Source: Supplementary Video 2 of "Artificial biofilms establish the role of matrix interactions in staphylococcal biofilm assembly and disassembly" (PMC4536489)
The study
The authors mix free-living (planktonic) Staphylococcus epidermidis RP62A cells with chitosan, a polysaccharide standing in for the bacterium's own matrix polysaccharide, to build artificial biofilms ("constructs"). They vary cell density, chitosan concentration and pH, and compare the constructs with planktonic cells and natural biofilms.

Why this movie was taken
It shows one construct, the high cellular density one, made from cells at OD600 = 1.4 with 0.3 wt.% chitosan in tryptic soy broth plus glucose, at pH 4.3, imaged after about two hours of equilibration. Green is Syto9, a nucleic acid stain marking the bacteria; no chitosan signal is evident in the frame provided. Single-panel confocal time series in one plane, 100x oil objective. The methods give 150 images of 31 × 31 µm at 15 frames per second for such series; playback speed of this file is not stated, and no clock is visible. A title card comes first. Scale bar 5 µm.

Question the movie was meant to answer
How do the individual bacteria in this construct behave over time, and do their positions change?

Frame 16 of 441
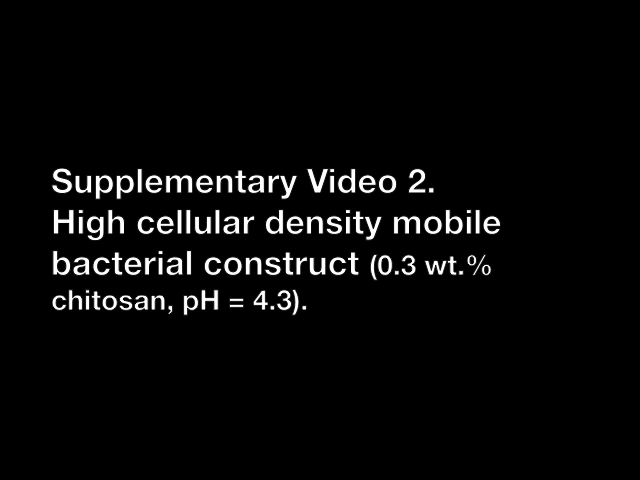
Staphylococcus epidermidis is a round, non-flagellated bacterium, roughly a micrometre across, so any movement here should come from thermal jostling or flow rather than swimming. In a natural biofilm, its cells are held together by a self-made matrix that includes PNAG (also called PIA), a partly deacetylated, positively charged polysaccharide that clings to the negatively charged cell wall, along with proteins and extracellular DNA. Chitosan stands in for that polymer here.

Its behaviour depends on pH: chitosan amines have a pKa near 6.5, so at pH 4.3 most are protonated and the chains repel one another and stay dissolved. They could still bind and bridge cells, but probably form a viscous solution rather than a solid, self-associated network. The experiment therefore asks whether densely mixed cells are caged, clustered or free to wander. At 15 images per second, 150 images cover about ten seconds, too short for growth or division to matter. Syto9 will mark nucleic acid, and so cell position, but does not by itself report viability.

No bacteria are visible yet. The title card calls this construct "mobile", which is the authors' conclusion; the cells' actual state, after about two hours of equilibration, remains to be seen.

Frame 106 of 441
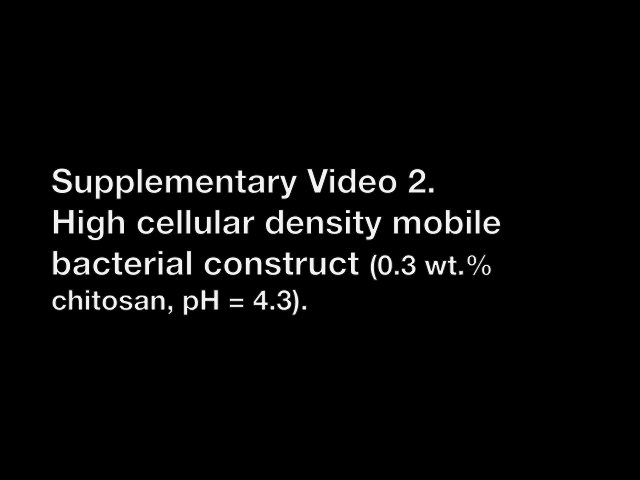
The bacteria are still not in view: the title card persists, so this interval says nothing yet about whether the cells are held or free.

What to expect can be estimated. A free sphere about 1 µm across in water diffuses at roughly 0.4 µm²/s, so over ten seconds it would typically wander about 4 µm in the plane, several cell diameters. If dissolved chitosan made the medium ten times more viscous (a guess), that would drop to a little over 1 µm. Cells bridged into a network should instead jiggle around fixed positions, and linked clusters should move as units. Free cells should also drift through the focal plane, brightening or fading without any change in their nucleic acid. Neighbours moving independently would point to thermal motion, while a shared direction would suggest flow.

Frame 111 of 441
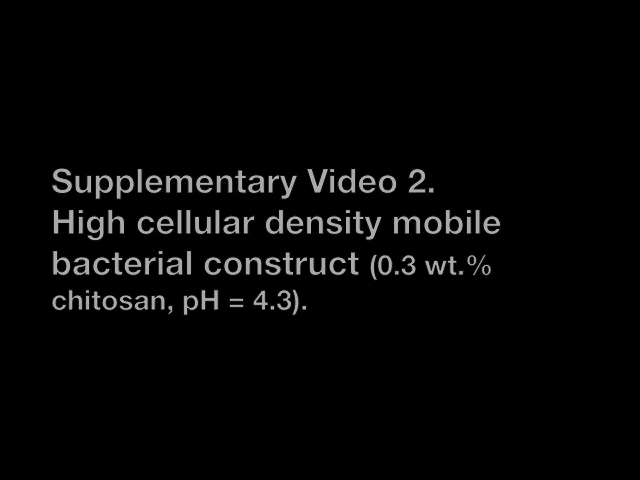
The bacteria remain out of view: only the title card is fading, which is editing and not a loss of Syto9 signal, so the construct's behaviour is still untested.

When the cells appear, their arrangement will be informative even before they move. S. epidermidis divides in more than one plane, and daughters often stay attached through their shared wall, so pairs and small clumps would be expected even without any chitosan. Touching cells alone would therefore not show that the polymer has bridged them. Larger aggregates that hold their shape while moving would be more suggestive, though the strain's own PNAG, carried over from culture, could also hold cells together. RP62A is known from other work as a strong PNAG producer.

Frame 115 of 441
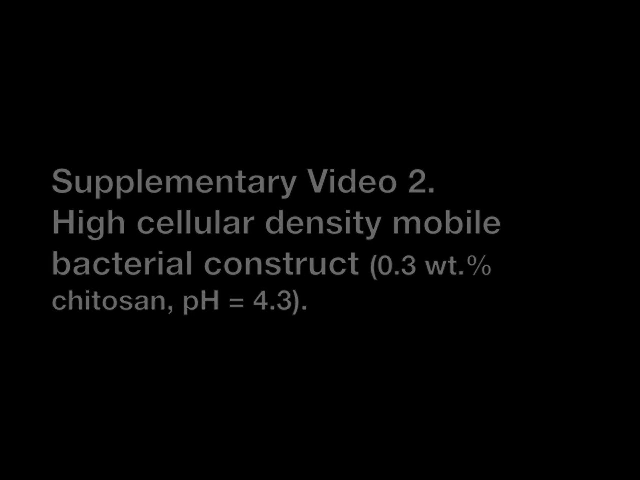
The bacteria have still not appeared. Only the title card dims further, so this interval says nothing about whether the cells are held or free.

One point about the pH affects how the coming images should be read, because acid acts on the cells as well as on the chitosan. The phosphates of staphylococcal wall teichoic acids should stay negatively charged at pH 4.3, while some surface carboxyl groups will be protonated. The wall therefore probably carries less net negative charge than at neutral pH but can still attract cationic chitosan. Cells could be coated by polymer yet remain mobile, if the coated surfaces repel one another and the chains between them do not form a network. Free movement would thus argue against a continuous load-bearing gel, but not against chitosan binding to individual cells.

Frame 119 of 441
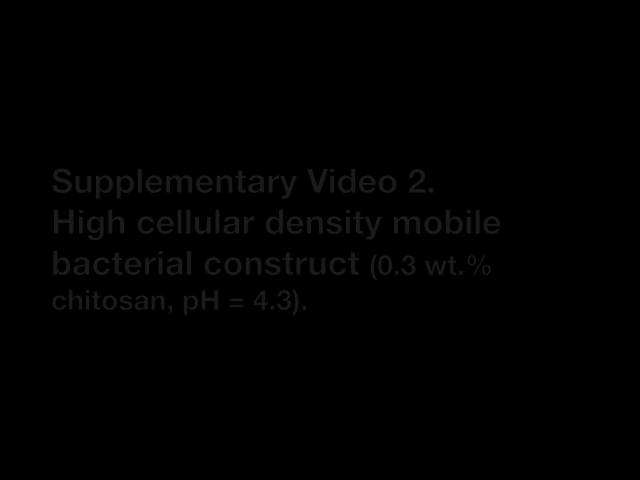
The bacteria are still out of view: the title card is almost gone and no Syto9-stained cell has appeared behind it, so nothing can yet be said about their mobility.

My first note called the cells "densely mixed", which may overstate the crowding. If OD600 = 1.4 is the final density, it probably means several hundred million cells per millilitre, well under 0.1% of the volume. Spread evenly, that would put only about one cell, or fewer, in a 31 × 31 µm slice a micrometre thick. Many cells in the plane would therefore imply local concentration, by clumping or by settling. Staphylococci are slightly denser than medium and could sink a few hundred micrometres in two hours in water, though less in viscous chitosan. Local crowding could then slow the cells even without a polymer network.

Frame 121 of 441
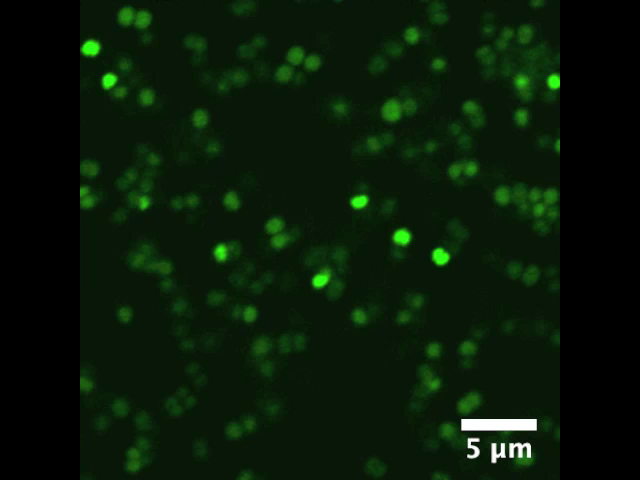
The bacteria come into view as a loose suspension of single cocci, pairs and small irregular clusters separated by open, cell-free medium, with no continuous network of touching cells in this plane. Cells measure about 1 µm, and several pairs or notched cells look like recently divided or still-attached daughters, so chitosan bridging need not explain the smallest groups. The larger clusters could reflect bridging, residual PNAG or incomplete separation.

Well over a hundred cells are visible, far above the roughly one per slice I estimated from OD600 = 1.4, so the cells have probably settled or clumped here, or that OD is not the final density.

Many dim, blurred cells probably lie above or below the plane. A few are far brighter than similarly sharp neighbours, suggesting more Syto9 uptake or nucleic acid; envelope damage by acid and cationic chitosan is one possible cause, but this stain alone cannot show it. Mobility cannot be judged until positions are compared.

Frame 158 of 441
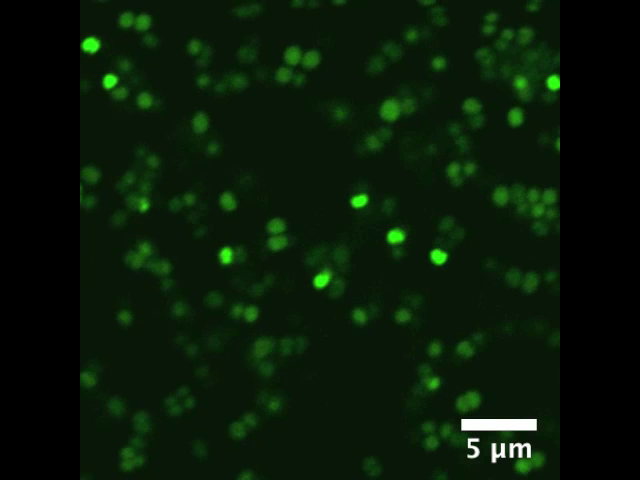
The cells jostle independently but remain close to where they started, as expected for Brownian motion that is slowed or restrained. One strongly Syto9-stained coccus drifts about half a micrometre, its dim partner following. Another swings roughly 0.6 µm the opposite way and then comes slightly back, so flow is not carrying them together.

Groups largely keep their members. One pair pivots while staying in contact, whereas the large cluster of touching cocci shifts by less than 0.1 µm, as expected if it diffuses as a bigger linked unit with more drag, though a hold from surface or polymer is also possible. Some cells brighten or fade beside steady neighbours, probably by moving or tilting through the focal plane rather than by changing nucleic acid.

If the file runs at roughly acquisition speed, this is about 1.2 s, and free single cocci in water should travel 1–2 µm; the typical cell here moves under 0.2 µm and few exceed 0.5 µm. Viscous chitosan, tethering or a nearby surface could explain that, and only longer tracking can separate slow wandering from caging.

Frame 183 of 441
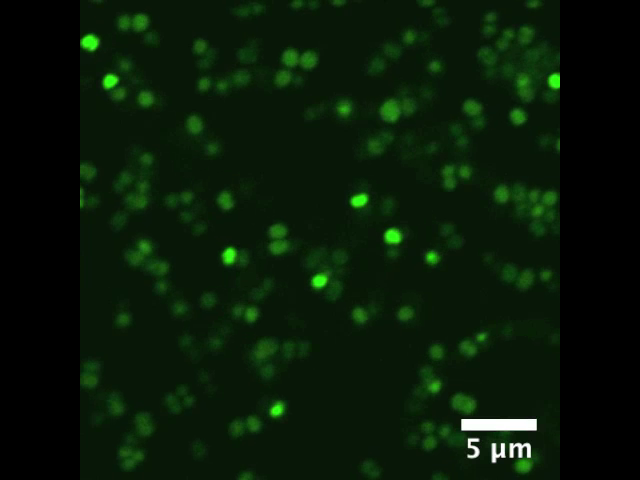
The cocci are moving in three dimensions, through the depth of the construct as well as sideways. A faint, blurred cell near a pair at the lower edge becomes one of the brightest Syto9-stained cells over several frames, so some strongly stained cells had simply been out of focus. Another intensely stained coccus stays bright, then abruptly dims and shrinks while similarly bright cells nearby hold steady. That rules out bleaching or whole-field focus drift and points to single cells crossing the optical section or small groups tilting through it.

One attached pair turns by roughly 40° without separating, and a trio shifts about 0.3 µm as a unit, so such groups are not rigidly anchored. The large cluster still barely moves.

If the 150 images fill the frames after the title card, this interval is about 0.8 s. The typical cell moves only about 0.2 µm in it. Chitosan-free cells in the companion planktonic movie move roughly 0.5 µm in that time, while cells in the companion arrested construct at pH 7.3 do not measurably move. The cells here are therefore slowed but not locked, through viscous drag, loose tethering by chitosan, or both.

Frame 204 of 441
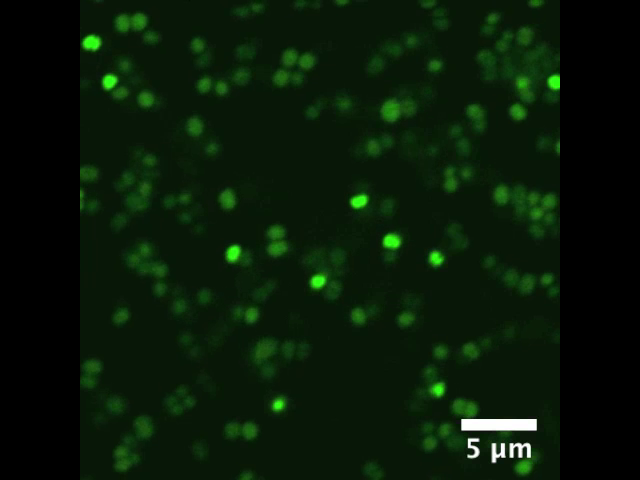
The cocci are still diffusing slowly as small linked units, and their rotation is clearer than before. One foursome tilts into the optical section: its faint fourth member becomes distinct beside three cells that stay put, so an apparent trio can be a larger group seen edge-on. One blurred doublet resolves into two cells, and another pair shifts about 0.3 µm while turning roughly 20°, still in contact. Such turning argues against stiff attachment to a surrounding gel.

Elsewhere, several neighbouring cocci, not all visibly touching, shift about 0.3 µm the same way, while nearby cells go elsewhere. This hints at local links, perhaps chitosan, PNAG or out-of-plane cells, though coupling through the fluid could also contribute. The large cluster keeps its arrangement.

Those shifts are the larger ones; the typical cell moves about 0.15–0.2 µm in perhaps 0.7 s. Squared displacements are at least about fourfold smaller than for chitosan-free cells in the companion planktonic movie. That fits viscous drag, but loose tethers remain possible.

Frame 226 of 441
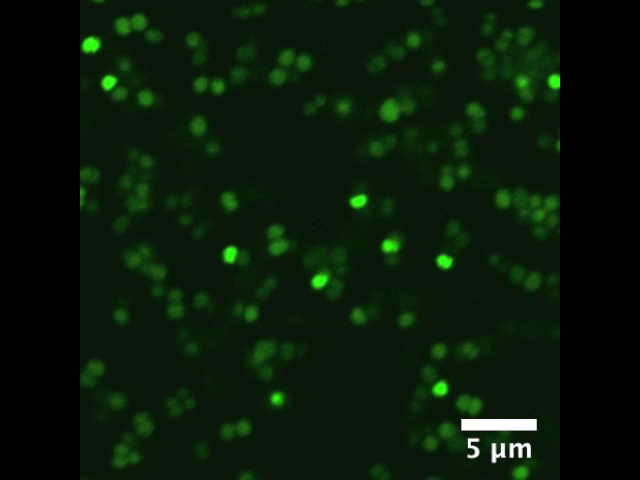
The cocci continue to wander thermally, and reversible focus changes now show that some groups rock about rather than settle. One intensely Syto9-stained coccus drifts about 0.6 µm, dims on the way and recovers its full signal. Lysis or bleaching would not reverse like that, so it probably dipped out of the optical section and returned. The foursome that had tilted into view loses its fourth member again while its other three cells shift about 0.2 µm together. One blurred cell meanwhile resolves into a pair.

A row of three cocci moves about 0.45 µm with little change in spacing, although a cell near its end fades. These cells are probably linked, but by cell wall, PNAG or chitosan cannot be told. Another pair travels about 0.3 µm and turns roughly 20°. The large cluster shifts about 0.2 µm as a unit, so it is not rigidly fixed. Other groups move in different directions, arguing against bulk flow.

Most displacements, typically about 0.2 µm, fall short even of the roughly 0.5 µm seen for chitosan-free cells in the companion planktonic movie. Viscous drag fits well, but net displacement over less than a second cannot exclude loose caging.

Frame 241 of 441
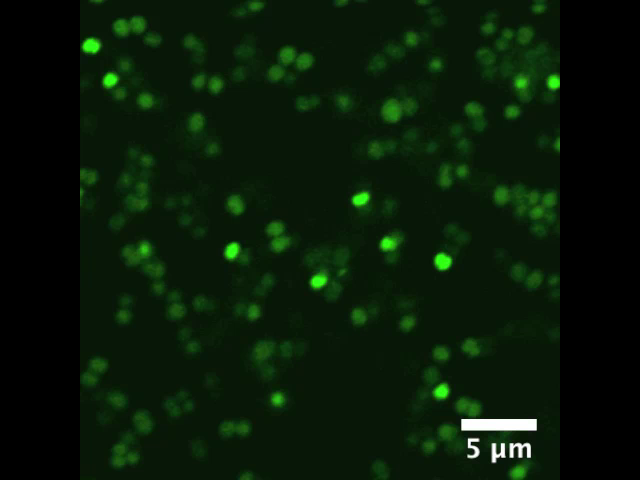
The cocci keep diffusing as small linked units, and pair rotation is again the clearest sign. One dim pair moves about 0.4 µm and swings roughly 35° while its cells stay together; another group travels about 0.5 µm in a different direction. The large cluster keeps its arrangement but shifts about 0.2 µm back to where it had been, so it wobbles as one unit. Groups go different ways, so there is no general flow.

Several cells also move through the optical section. In the clump on the left, one coccus brightens over several frames beside steadier neighbours, and a faint companion emerges next to a cell lower down. Within a dim, out-of-focus group, a spot smaller than a coccus appears and persists. It could be the edge of a strongly Syto9-stained cell, or a DNA-rich fragment.

Hidden partners like these complicate any comparison with single cocci. The chitosan-free cells of the companion planktonic movie are a fairer reference, since many are pairs too, and they move clearly farther in the same time. The slowing is therefore not just an effect of grouping; tethering remains possible alongside drag.

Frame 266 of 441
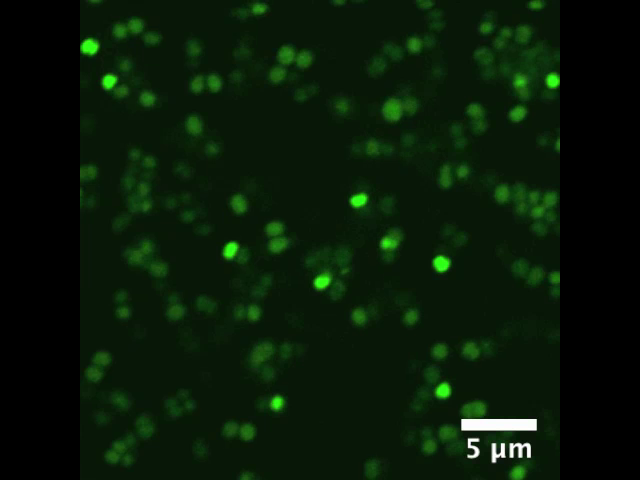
The cocci keep diffusing as small linked units, while the large cluster, after shifting about 0.2 µm and back, settles again. One dim pair travels about 0.7 µm and another about 0.5 µm, each staying together, while the large cluster shifts by less than 0.1 µm. Drag alone would probably slow a cluster that size only two- to threefold relative to a pair. It may extend out of the plane, touch a surface or be loosely tethered by polymer.

Cells also keep crossing the optical section. The coccus that had brightened in the left clump dims again, and a faint pair below it disappears. Elsewhere, an isolated-looking coccus sharpens and brightens, then a dim companion appears beside it, suggesting a tilting pair.

The small bright spot persists, shifting slightly the same way as the intensely stained coccus next to it, so it is probably attached to that group.

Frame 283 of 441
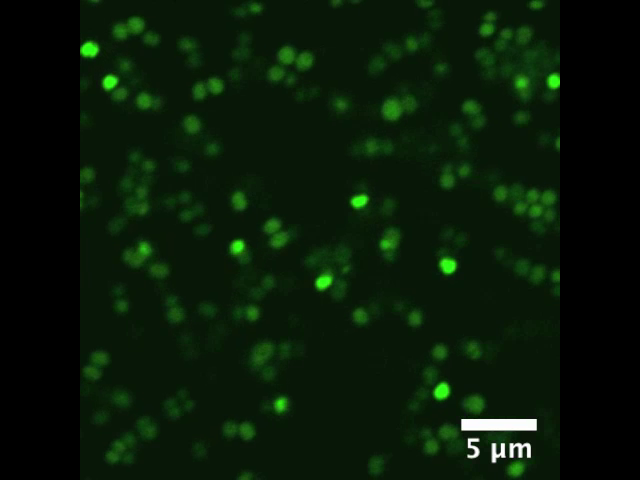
The cocci keep diffusing as small linked units, and tumbling now stands out more than travel. One intensely Syto9-stained coccus swings about 0.5 µm around its dim partner, turning the pair by roughly 40° without separating. In the central group, another strongly stained coccus dims as the partners beside it become clearer, so that group is probably turning too. Toward the lower right, a side-by-side doublet becomes one round profile, probably a pair tipping end-on rather than a cell being lost. The coccus in the left clump brightens again after dimming, so that group is rocking through the optical section. Another cell near the upper right fades while its neighbours stay steady.

The large cluster shifts just over 0.1 µm together, and some members sharpen while a lower one fades, as if it tilts slightly. It is not rigidly fixed, though loose tethering remains possible. Free rotation with modest travel fits dissolved, viscous chitosan better than a stiff gel, but does not exclude flexible tethers.

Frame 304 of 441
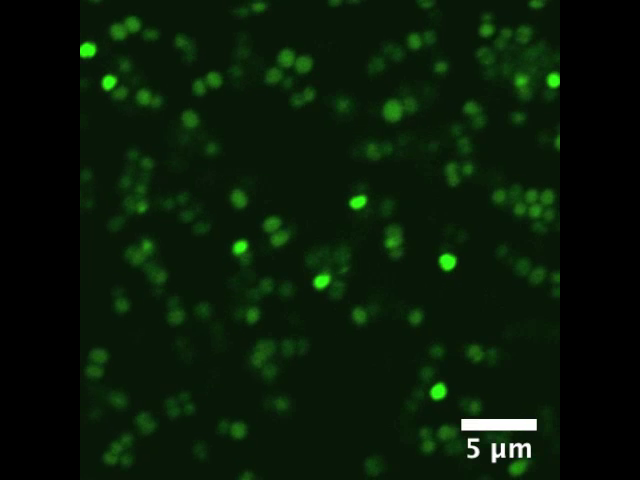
The cocci keep crossing the optical section, and one such crossing is almost purely vertical. An intensely Syto9-stained coccus near the bottom dims steadily to a faint blur with almost no sideways movement, while most similarly bright cells stay bright; one in the central group is also fading, more slowly. Sideways tracking alone therefore underestimates mobility. In the opposite sense, a blurred pair below the upper foursome sharpens into a distinct doublet.

The doublet that had become one round profile briefly shows two lobes again before fading, supporting the idea that it tipped and lost neither cell. Another pair moves about 0.5 µm as one cell dims, as if travelling and tilting together.

An intensely stained coccus and two dimmer cells above it shift about 0.2 µm together, while a trio farther up moves 0.3 µm the opposite way. That suggests local links or fluid coupling rather than flow. The large cluster stays nearly still. Dissolved, viscous chitosan still fits best; flexible tethers remain possible.

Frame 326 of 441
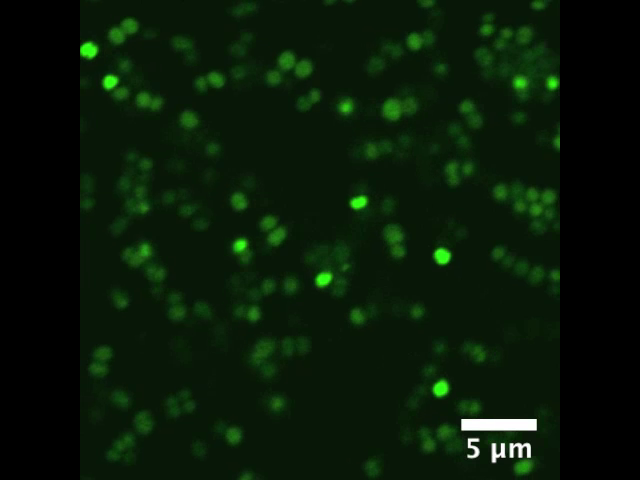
The cocci continue to move through the optical section in both directions, which fits thermal wandering better than settling. One blurred coccus below the upper foursome steadily sharpens and brightens while moving only about 0.2 µm sideways, the reverse of the nearly vertical dip seen earlier. Meanwhile the foursome loses its faint fourth member again, consistent with rocking. In the central group, the once intensely Syto9-stained coccus finishes fading as two ordinary-looking neighbours line up in focus, probably because the group has turned it out of the plane.

Below the large cluster, a row of about five cocci roughly 4 µm long becomes clearer as its outer cell brightens and another fills a gap. It probably tilts into the plane as one linked unit. Staphylococci more often form clumps than chains, so PNAG or chitosan may link it, but chance alignment is possible.

One intensely Syto9-stained coccus drifts about 0.5 µm, and a pair moves about 0.45 µm in another direction without separating. The large cluster mostly keeps its arrangement. Independent motion still favours viscous drag, without excluding flexible tethers.

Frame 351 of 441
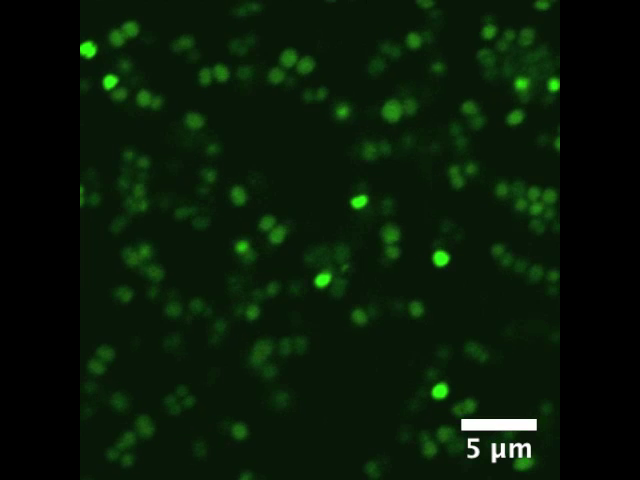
The cocci continue to tumble and wander as small linked units, and the row of about five below the large cluster now looks more like a real group than a chance alignment. Its members stay in order and shift by only about 0.2 µm, roughly together. The large cluster beside it also keeps its arrangement, so a shared restraint or nearby surface is possible.

Small groups turn more freely. The doublet below the upper foursome swings roughly 30° while its cells remain together, and a pair to the left of the foursome moves about 0.5 µm as its dimmer partner brightens to match the other, as expected when a tilted pair levels into the optical section. Another coccus near the upper right, dim at first, steadily brightens and sharpens with little sideways travel, while one in the lower centre fades; Syto9-stained neighbours hold steady, so both probably moved vertically.

Viscous drag on small groups still fits, with flexible links among some cells.

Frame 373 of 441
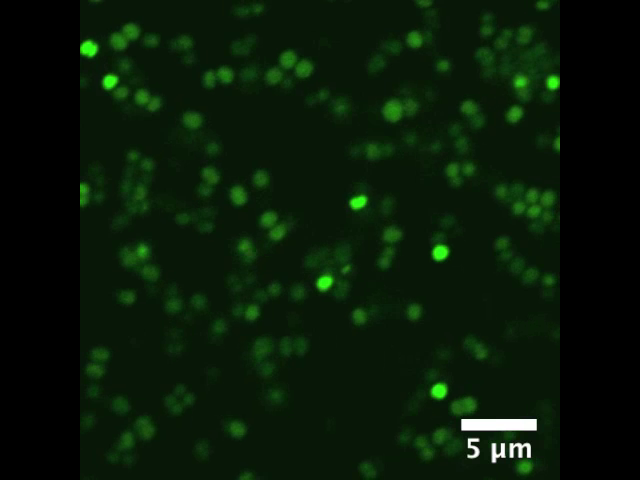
The row of about five cocci below the large cluster turns as one unit, the best evidence yet that its cells are linked. Its upper end moves about 0.5 µm one way and its lower end about 0.4 µm the other, a progressive turn of roughly 15° with length and order preserved. My suggestion that it shares a restraint with the large cluster now looks weaker, since that cluster barely shifts.

If this interval lasts about 0.7 s, a row this long in water would typically turn some 15–20°. But this is the row's clearest turn so far, after little rotation in the preceding interval, so it cannot show that drag is water-like; it does argue against a stiff gel.

Elsewhere, a coccus emerges in previously empty medium, while another dims abruptly in place, as expected for vertical crossings. The lower cell of a central doublet resolves into two as it swings aside, so that group has at least three members. The small bright spot sharpens into a rod under 1 µm long, more like a DNA-rich fragment than a whole coccus.

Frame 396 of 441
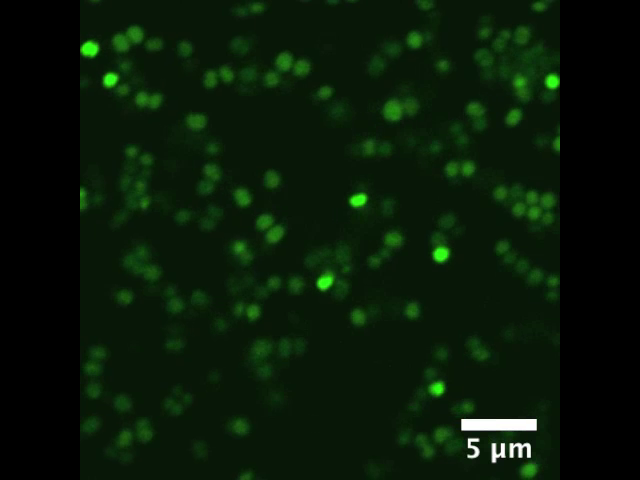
The cocci keep turning and drifting as small linked units, and one central group now confirms that cells in a line can pivot together. Its two lower cells swing steadily aside by roughly 25° while staying next to the upper one, extending the turn seen earlier. Near the upper left, a pair also turns about 25° without separating.

The row of five mostly slides about 0.35 µm along its length, turning only slightly and keeping its order, while the large cluster beside it barely moves. A sixth coccus below its outer end, in and out of focus before, is distinct again and may belong to it.

One isolated-looking coccus travels about 0.7 µm, against a typical 0.15–0.2 µm for other cells in this interval. It overlaps the motion of chitosan-free cells in the companion planktonic movie, roughly 0.5 µm in the same time, but one of the biggest movers among a hundred or so says little about the drag chitosan exerts.

The lower-right doublet dims gradually and a trio loses its third member, probably through vertical motion. The small rod also fades late beside its steady, strongly Syto9-stained neighbour, so its identity remains uncertain.

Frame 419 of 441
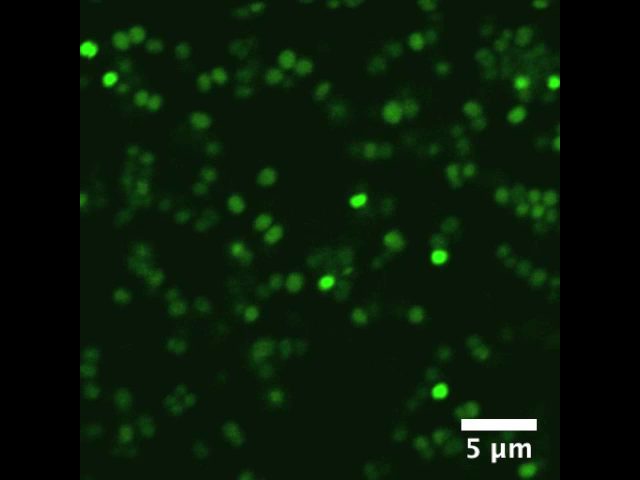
The cocci keep tumbling in three dimensions as small linked units, and the central group that had been swinging sideways now tilts as well. Its two lower cells fade together while the upper one stays bright and shows a second lobe, so a linked line is probably dipping out of the optical section. The outer end of the row below the large cluster dims along with the sixth coccus, weak support for that cell belonging to the row.

The small rod reappears in nearly the same place, so its earlier fading was probably a change of tilt or depth. It remains associated with that group rather than dissolving or drifting away.

A pair left of the upper foursome travels about 0.45 µm intact, while one coccus farther down moves about 0.6 µm in another direction. The large cluster shifts about 0.2 µm together, again showing that it is not rigidly fixed. Mobile groups in viscous, dissolved chitosan still fit best, although flexible tethers remain possible.

